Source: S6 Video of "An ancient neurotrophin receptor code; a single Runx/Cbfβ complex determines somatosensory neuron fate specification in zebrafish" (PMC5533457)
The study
The authors use zebrafish larvae carrying mutations in the transcription factor genes runx1 and runx3, or in their cofactor gene cbfb, to ask how these genes affect the development of somatosensory neurons, which sense touch, heat and irritant chemicals, and the behaviour that depends on them.

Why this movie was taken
It is part of a tail stimulation assay comparing wild-type and runx1 W84X (truncation) mutant larvae given vehicle, the irritant AITC (mustard oil) or touch. This one is a runx1 mutant given touch with a fishing line 0.018 cm in diameter. The methods describe larvae set in 1.5% agarose with the agarose around the tail cut away so the tail is free; age is given as 3 days post fertilization in the methods and figure legend but 5 days in the results. Single panel, ordinary camcorder video, no fluorescent marker. Recorded at 60 frames per second; playback speed is not stated. No clock or scale bar is seen in the first and last frames.

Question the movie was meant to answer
What, if anything, does the larva do when its tail is touched?

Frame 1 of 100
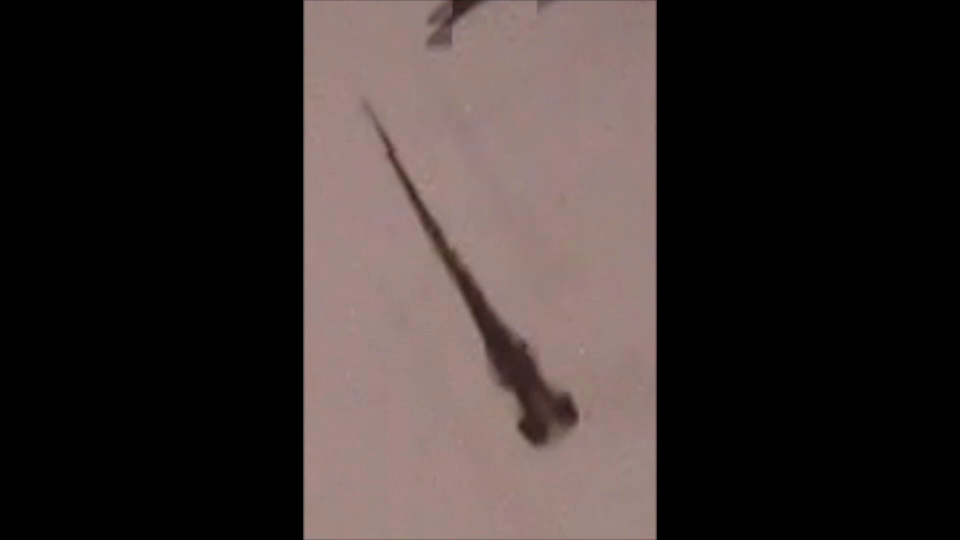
The larva is at rest, with its body axis straight from the pigmented eyes to the tail tip and no bend that would signal active muscle on one side; the small step near the tail tip is a fault in the picture, which also breaks up the dark object beyond it. Its head is presumably held by agarose, which cannot be seen here, leaving the tail free to report motor output.

Touch on the tail is normally detected by Rohon-Beard neurons in the dorsal spinal cord, and increasingly by dorsal root ganglion neurons, whose bare endings branch through the skin. From work in other larvae, these afferents excite spinal interneurons, which recruit motor neurons locally and carry the signal to hindbrain reticulospinal neurons, including the Mauthner cell and its relatives. The reply is usually a fast bend or alternating left-right swimming, beginning within tens of milliseconds.

Runx1 is a transcription factor that may help sensory neurons acquire their identity, including their channels and connections. This mutant, with a truncated Runx1, tests whether the touch pathway still works from skin to muscle; a response would also show that the motor circuit itself can run. The dark object is probably the fishing line or its holder, and it is not touching the larva, so this posture serves as the resting baseline. Whether the larva had already been touched before the clip begins cannot be told from this frame.

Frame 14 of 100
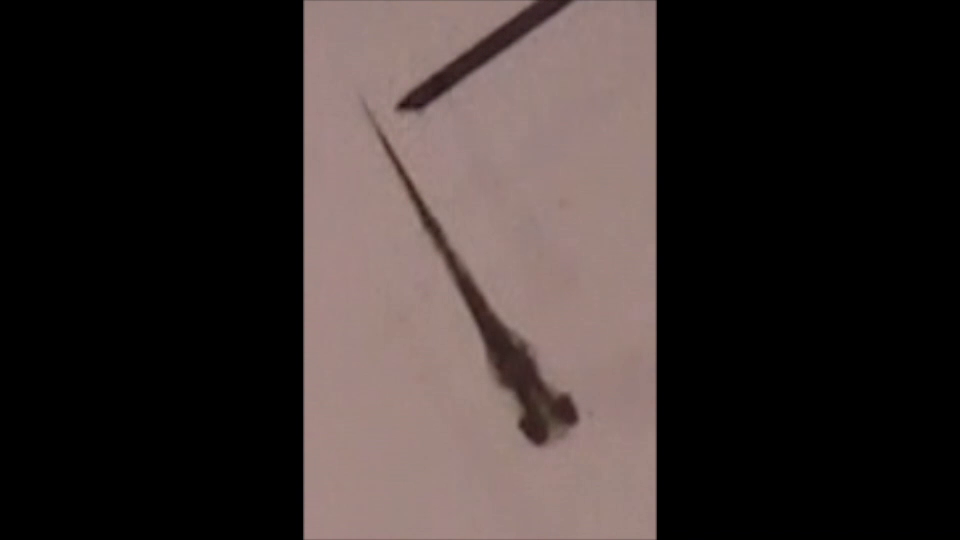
The larva stays at rest as the probe closes in on the tail tip, so its motor circuits are still not producing a bend. From frame 5 on, the trunk and tail keep the same straight line from eyes to tip while the probe advances beside the caudal end and then hovers, with a gap still visible. The probe is about as thick as expected for the fishing line relative to a larva roughly 4 mm long, so it is probably the line itself rather than a holder.

The picture is patchy before frame 5, and at frames 3 and 4 a faint, tail-like streak points out to the side of the true tail, along with stray pieces of line. These are probably remnants of moments before the clip was cut, so the tail may have been bending with the line near it shortly before. This larva may therefore be at rest without being naive to touch.

Without visible contact now, the skin endings of Rohon-Beard and dorsal root ganglion neurons should not be strongly deformed, so this stillness says nothing yet about touch sensing in the runx1 mutant. The approaching line could also have been seen by the eyes or felt as water flow by lateral line hair cells on the exposed tail. Neither cue, if detected, has triggered movement.

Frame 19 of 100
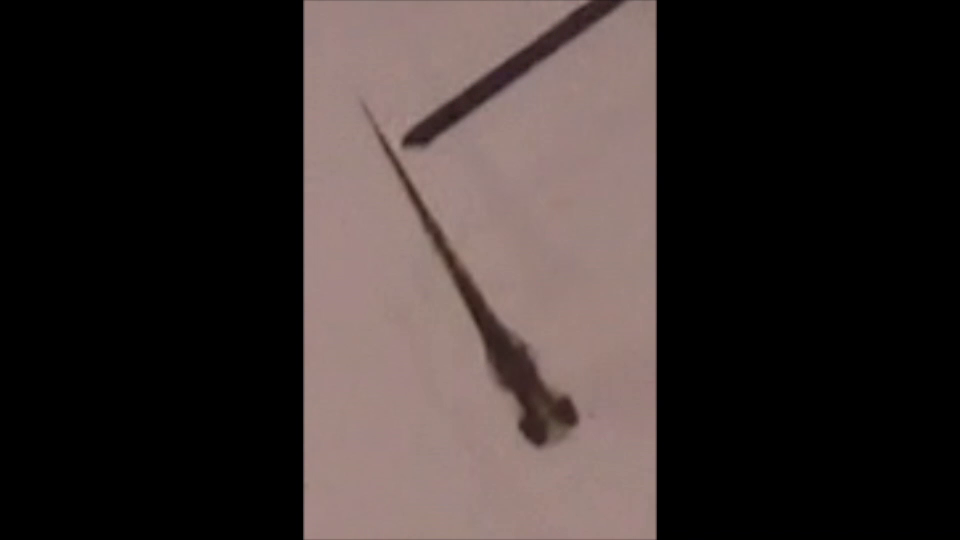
The larva still holds its resting posture while the line slides headward beside the tail and closes to less than its own width from the flank. The tail is neither pushed aside nor bent, so axial muscle on neither side is visibly contracting, and there is no mechanical sign that the skin has been pressed.

The line now faces the side of the tail rather than its tip, so contact here would press on flank skin, where sensory endings of Rohon-Beard neurons normally branch among the epidermal cells. Because only the darker tissue shows, a very light brush against transparent skin cannot be ruled out, but a narrow gap still seems to be present. The continued stillness therefore remains a pre-contact observation, not evidence of lost touch sensation in the runx1 mutant. It also shows that any water movement from this slow, close approach has not been enough to trigger an escape.

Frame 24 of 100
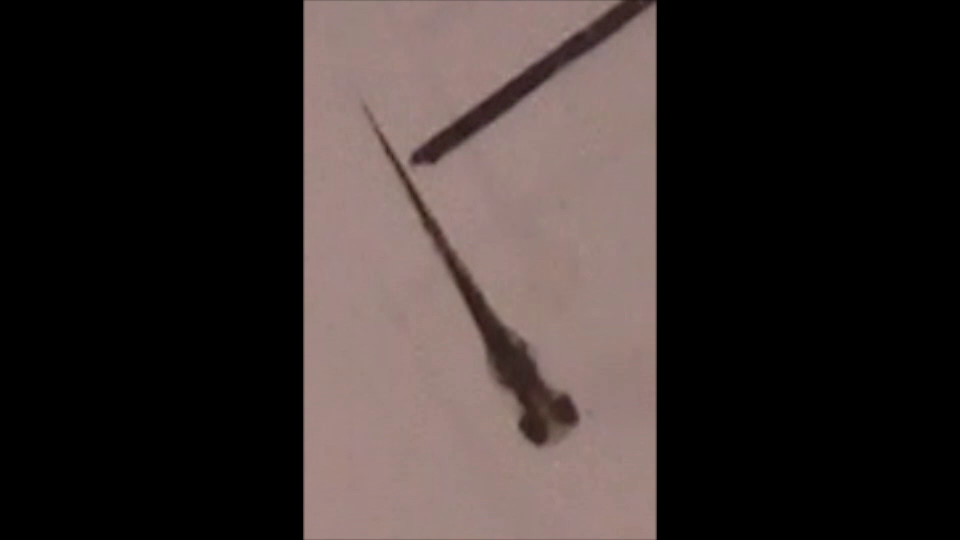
The larva stays at rest while the line moves a little farther headward and the gap to its flank narrows. Its trunk and tail hold the same line, with no sideways displacement or local dent, so there is still no evidence of axial muscle contraction or of the skin being pressed.

The line now lies beside a slightly thicker part of the tail, where muscle segments flank the spinal cord. A push here would probably deform skin served by Rohon-Beard endings and could also bend the tail passively. Passive bending would start at the line and move away from it, whereas a bend that continues after the line stops, or reverses toward it, would point to muscle driven by the motor circuit. Until contact is clear, the stillness does not test whether the runx1 mutant's touch neurons work.

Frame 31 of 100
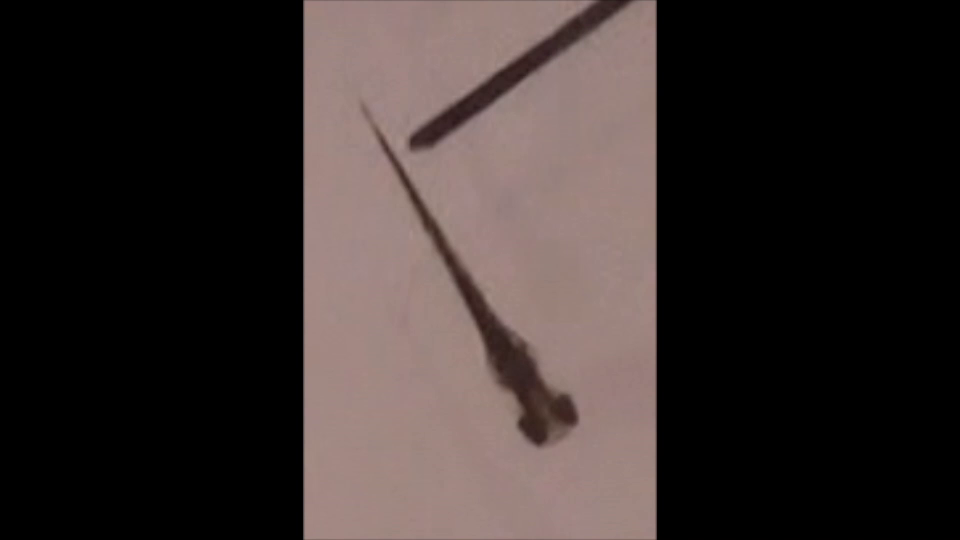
The larva probably receives its first light touch in this interval, yet its axial muscles stay quiet. After small back-and-forth movements beside the tail, the line closes the visible gap at frame 30, with its end meeting the edge of the flank, and has pulled away again by frame 31. The tail is not displaced or dented at that moment and keeps the same straight line afterward.

If the line really met the skin, the contact was brief and weak, perhaps too shallow to bring many Rohon-Beard endings to threshold. In this view from above, the line could also have passed at a slightly different depth without touching. The reply may simply not have begun: only one frame follows the apparent contact, and the unstated playback speed leaves its delay uncertain. The missing bend so far therefore does not show that the runx1 mutant's touch neurons or motor circuit have failed.

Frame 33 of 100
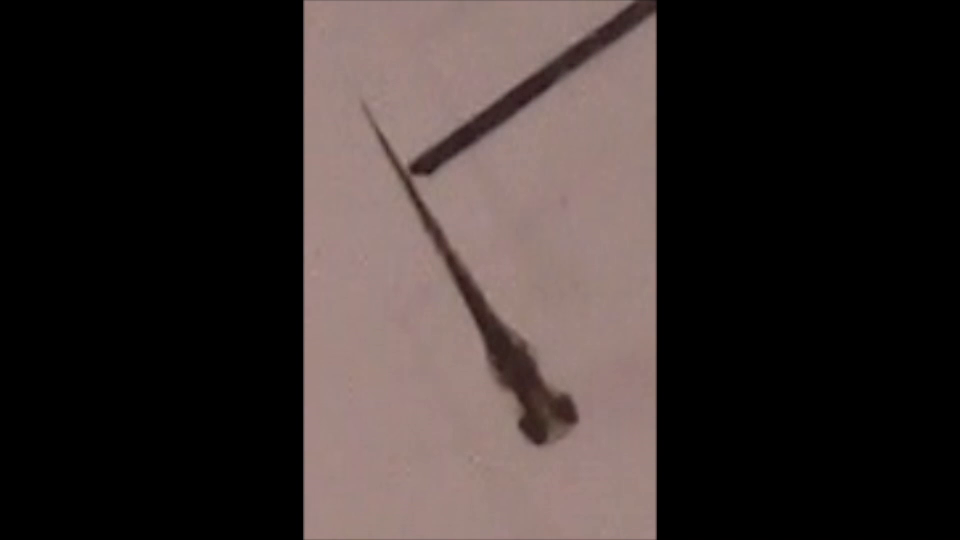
The larva is probably being touched a second time, and its axial muscles have still not answered. The line swings back in, crosses the remaining gap at frame 33 and meets the flank slightly closer to the head than before. The tail is not dented or pushed aside, so any force reaching the skin is small, and a pass just above or below the tail still cannot be excluded.

No bend has followed the apparent first contact three frames on. If these are consecutive camera frames at 60 per second, that is only about 50 milliseconds, long enough for many touch-evoked bends in other larvae to begin but not for every slower one. The first brush therefore probably either failed to bring enough Rohon-Beard endings to threshold or did not recruit the motor circuit. The new contact has had no time to produce a visible reply, so the next frames are the better test of touch sensing in this runx1 mutant.

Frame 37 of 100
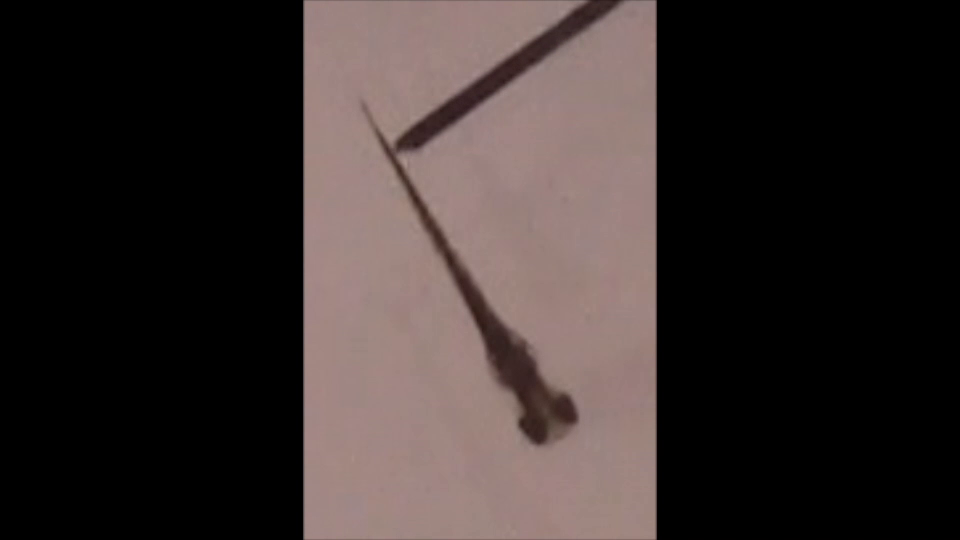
The larva still gives no motor reply, although its flank skin is now probably being stroked as well as tapped. The line lies against or very near the edge of the tail at frame 33, which frames 34 and 35 largely repeat, and then slides toward the tail tip at frames 36 and 37. The tail beside the line does not shift measurably, and no bend spreads along the trunk.

If contact was maintained, the moving line would have crossed fresh skin and so met additional Rohon-Beard endings. In other larvae, touch neurons often respond best when skin deformation changes, making a moving stroke potentially more effective than steady contact. The wait since the frame 33 contact is about 67 milliseconds if the repeated frames stand for real time, but could be half that if they are padding. A fast escape to that contact is therefore less likely but not excluded. Reduced touch sensitivity in the runx1 mutant is possible, but subthreshold force or a line slightly above the skin would look the same.

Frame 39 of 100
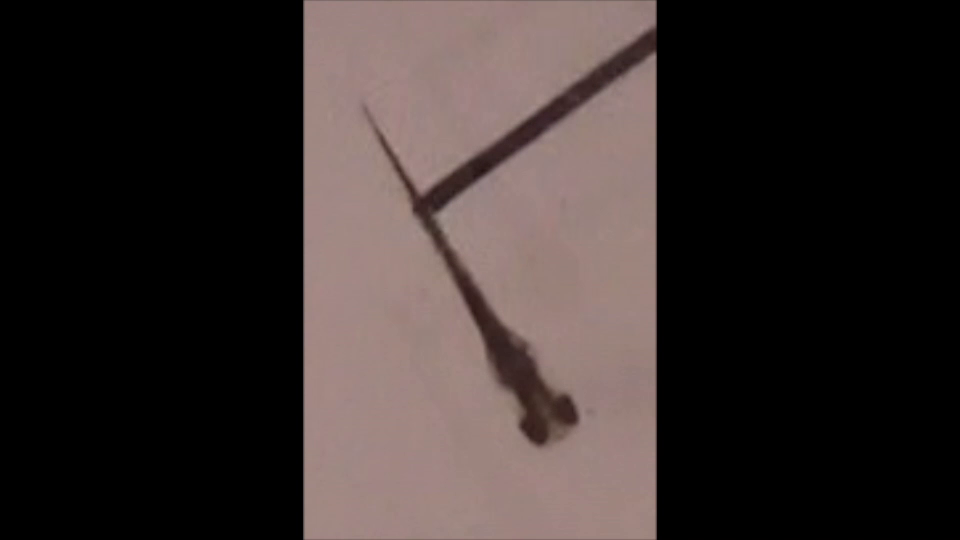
The larva now receives its most convincing touch so far, but its axial muscles have not visibly answered. From its place near the tail tip at frame 37, which frame 38 only repeats, the line jumps headward by about three of its own widths and overlaps the middle of the tail at frame 39. The tail keeps its resting line on both sides of the line to within about 0.3% of body length, so the line has not pushed it sideways. No curve spreads toward the trunk, and the head stays still.

If the line is pressing from above rather than passing clear of the skin, this faster stroke should deform the skin more than the earlier brushes and excite more Rohon-Beard endings. Even a normal larva might show nothing yet, because this contact is at most one or two frames old, about 17 to 33 milliseconds at true camera speed. The lack of reply to the gentler contacts still fits weak stimulation as well as reduced sensitivity in the runx1 mutant, so the next few frames are the stronger test.

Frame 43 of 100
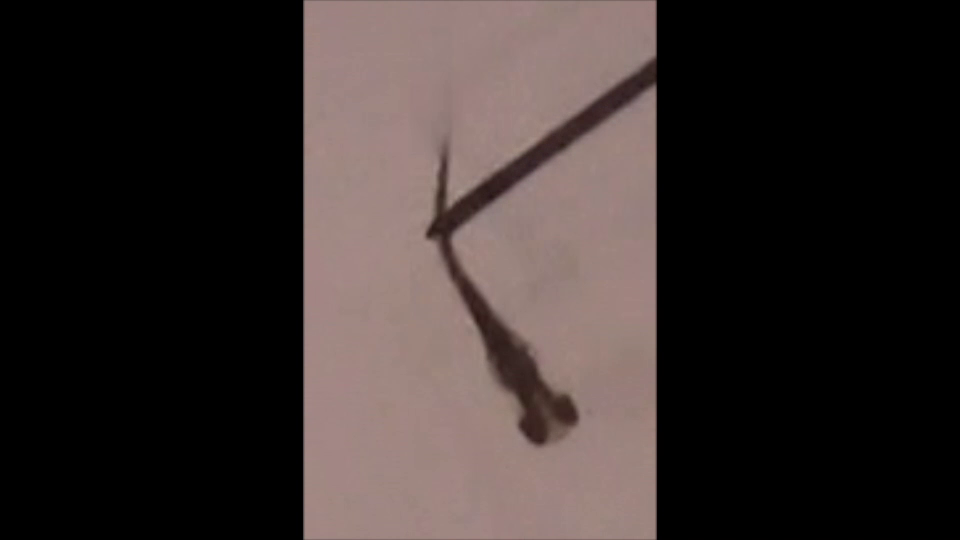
The larva answers the touch with fast tail movements, so this runx1 mutant can detect a tail stimulus and drive its muscles. The tail is still straight under the line at frame 40. By frame 41 it has swung into a deep curve away from the line, leaving a gap, and it then whips back to bend toward the line's side by frames 42 and 43. A passive push cannot easily explain a bend that leaves the line and then reverses, so axial muscle on the far side probably contracted first, followed by the near side, helped by elastic recoil. The blurred tip shows the motion is fast even within one exposure.

The bend appears two frames after the firmer contact, about 33 milliseconds at true camera speed, which fits Rohon-Beard input recruiting spinal and hindbrain escape circuits. The gentler brushes were therefore probably subthreshold, although a delayed reply to them or lateral line input remains possible. Touch sensitivity could still be reduced. The line overlaps the tail again at frame 43, so it may shape or restimulate the later bend.

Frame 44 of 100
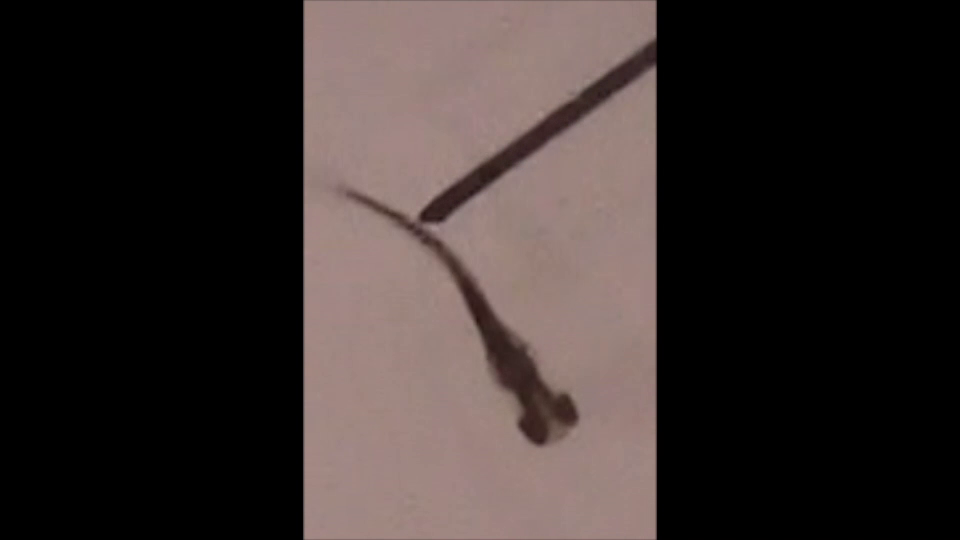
The larva swings its tail back to the side away from the line, so its response continues as alternating bending rather than a single flinch. At frame 43 the free tail leaned toward the line's side; by frame 44 it forms a smooth curve the other way, with the tip blurred, while the head and front trunk stay fixed. The line has not followed with a matching sweep, so muscle on the far side probably contracted again, though its end remains at or very near the tail and may have added a push or renewed touch.

In other larvae, excitatory spinal interneurons drive motor neurons on one side while glycinergic neurons crossing the cord silence the other, producing this alternation. The sequence away, toward, away since frame 41 suggests such circuitry works in this runx1 mutant. Three frames per cycle would be about 20 beats per second at true camera speed, but faster beats could be missed between frames.

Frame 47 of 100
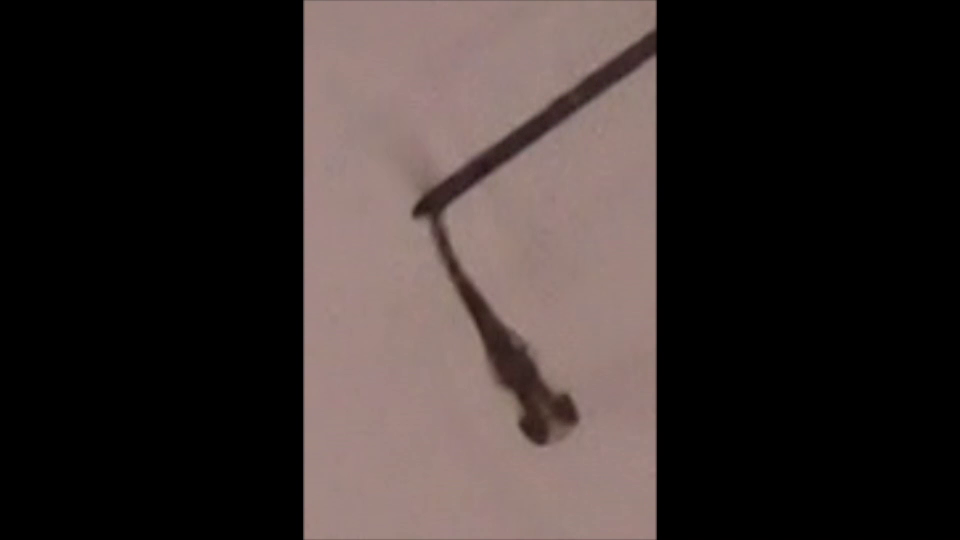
The larva keeps up its burst of swimming, swinging its tail from the far side across to the line's side at frame 45, with the tip back on the far side at frame 46, and on into a fast stroke at frame 47 that reduces the tip to a faint smear. At frame 46 the body is S-shaped: the front of the tail is still bowed toward the line's side while the rear already points the other way. This is the form expected if each bend starts near the trunk and travels tailward, as in other swimming fish, although the line across the tail could sharpen the kink. The line moves by only about its own width, so left and right axial muscle are probably powering these reversals in turn. The head and front trunk stay still, presumably held by agarose, so the thrust cannot carry the animal away.

A full cycle now spans only two frames, about 30 beats per second at true camera speed, so the earlier estimate of 20 is better treated as a lower bound. This is the camera's sampling limit, and the real rhythm could be faster, but it fits the 20 to 40 beats per second reported in other larvae at 4 days (PMC7029186).

The tail crosses the line's path without being stopped, probably passing beneath it. Overlap in this view therefore does not prove contact, though rubbing against the line could be renewing sensory drive. Either way, spinal rhythm generation appears to work in this runx1 mutant.

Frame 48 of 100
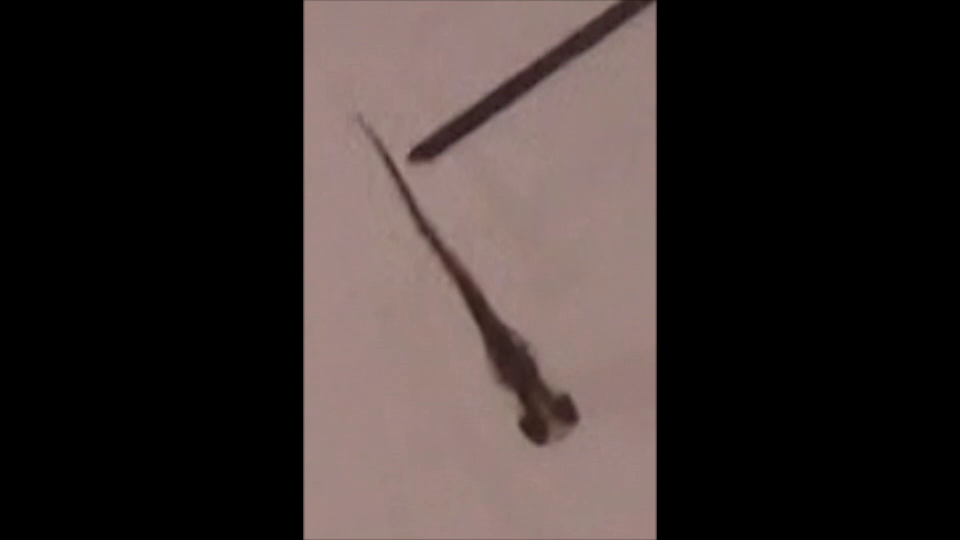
The larva's swimming burst is probably ending, because its tail has returned close to the resting line and is slow enough to show sharply almost to the tip. At frame 47 the same tip was smeared by a fast stroke. A tail still beating at full strength should move fastest as it crosses the midline, so a nearly straight and sharp tail suggests that left and right muscle drive has fallen. A turning point in a smaller beat could look the same, and a slight curve away from the line remains near the tip.

The line has moved toward the tail tip and now stands clear of the flank, so any renewed touch input has probably stopped. From the first bend, the burst lasted about seven frames, roughly 0.12 seconds at true camera speed. In other larvae, touch-evoked swimming outlasts the stimulus and stops as spinal excitation decays. Whether withdrawing the line helped end it in this runx1 mutant cannot be judged from this one frame.

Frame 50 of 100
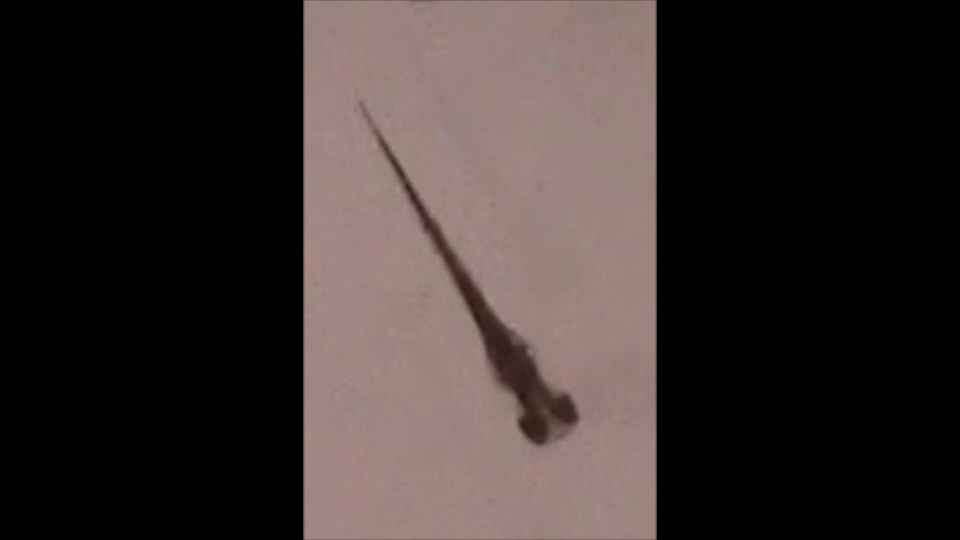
The larva brings its tail almost back to its resting line, so the swimming burst is decaying, as the last frame suggested. A small curve remains at frame 49, where the rear tail lies slightly to the far side and the tip hooks back toward the line's side. By frame 50 the tail is straight and sharp to the tip. This looks like the last weak wave dying out, with any final muscle activity hard to separate from elastic recoil and water drag.

The line is pulled well clear by frame 49 and is gone by frame 50, but the beats had already shrunk at frame 48. The withdrawal therefore does not obviously restart swimming, even if water flow reached lateral line hair cells.

From first bend to straight tail takes about nine frames, 0.15 seconds at true camera speed. In other larvae, spinal rhythm networks stop as excitatory drive fades. This runx1 mutant seems able to end the response as well as start it, although one straight frame cannot prove lasting rest.

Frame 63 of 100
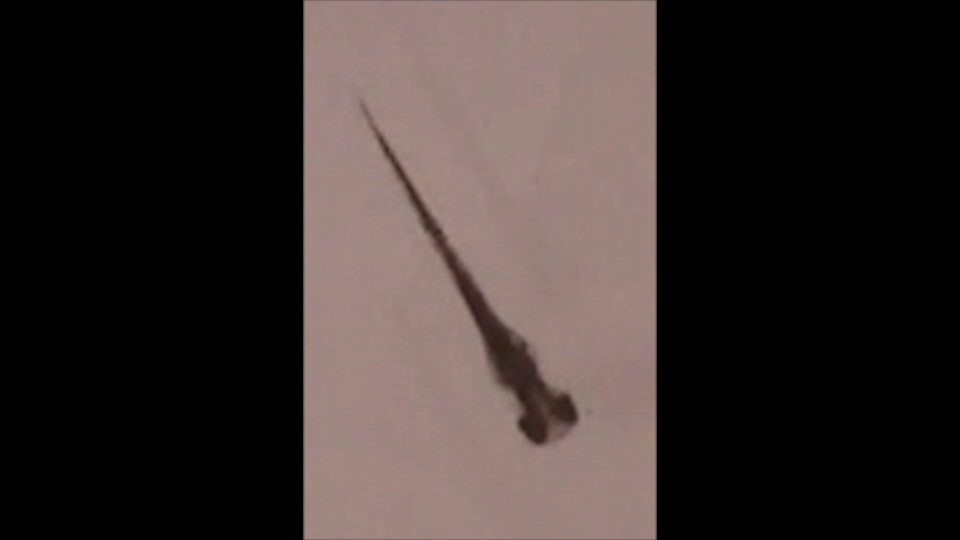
The larva stays at rest after its swimming burst, with the tail straight and sharp along its pre-touch line throughout this interval and the line gone from view. The 13 frames, about 0.22 seconds at true camera speed, outlast the burst itself. This supports the earlier reading that swimming had ended rather than paused at a straight moment between beats: continued beating at the earlier strength should have left a curved or blurred tail in some of these views.

The straight posture also shows no lasting muscle contraction on one side. The touch therefore evoked a brief, self-limiting response, and the spinal rhythm has probably fallen quiet as excitation faded. The runx1 mutant shows neither repeated bouts nor a visible delayed reaction to the line's withdrawal so far. How its touch threshold or burst length compares with wild type cannot be judged from this larva alone.

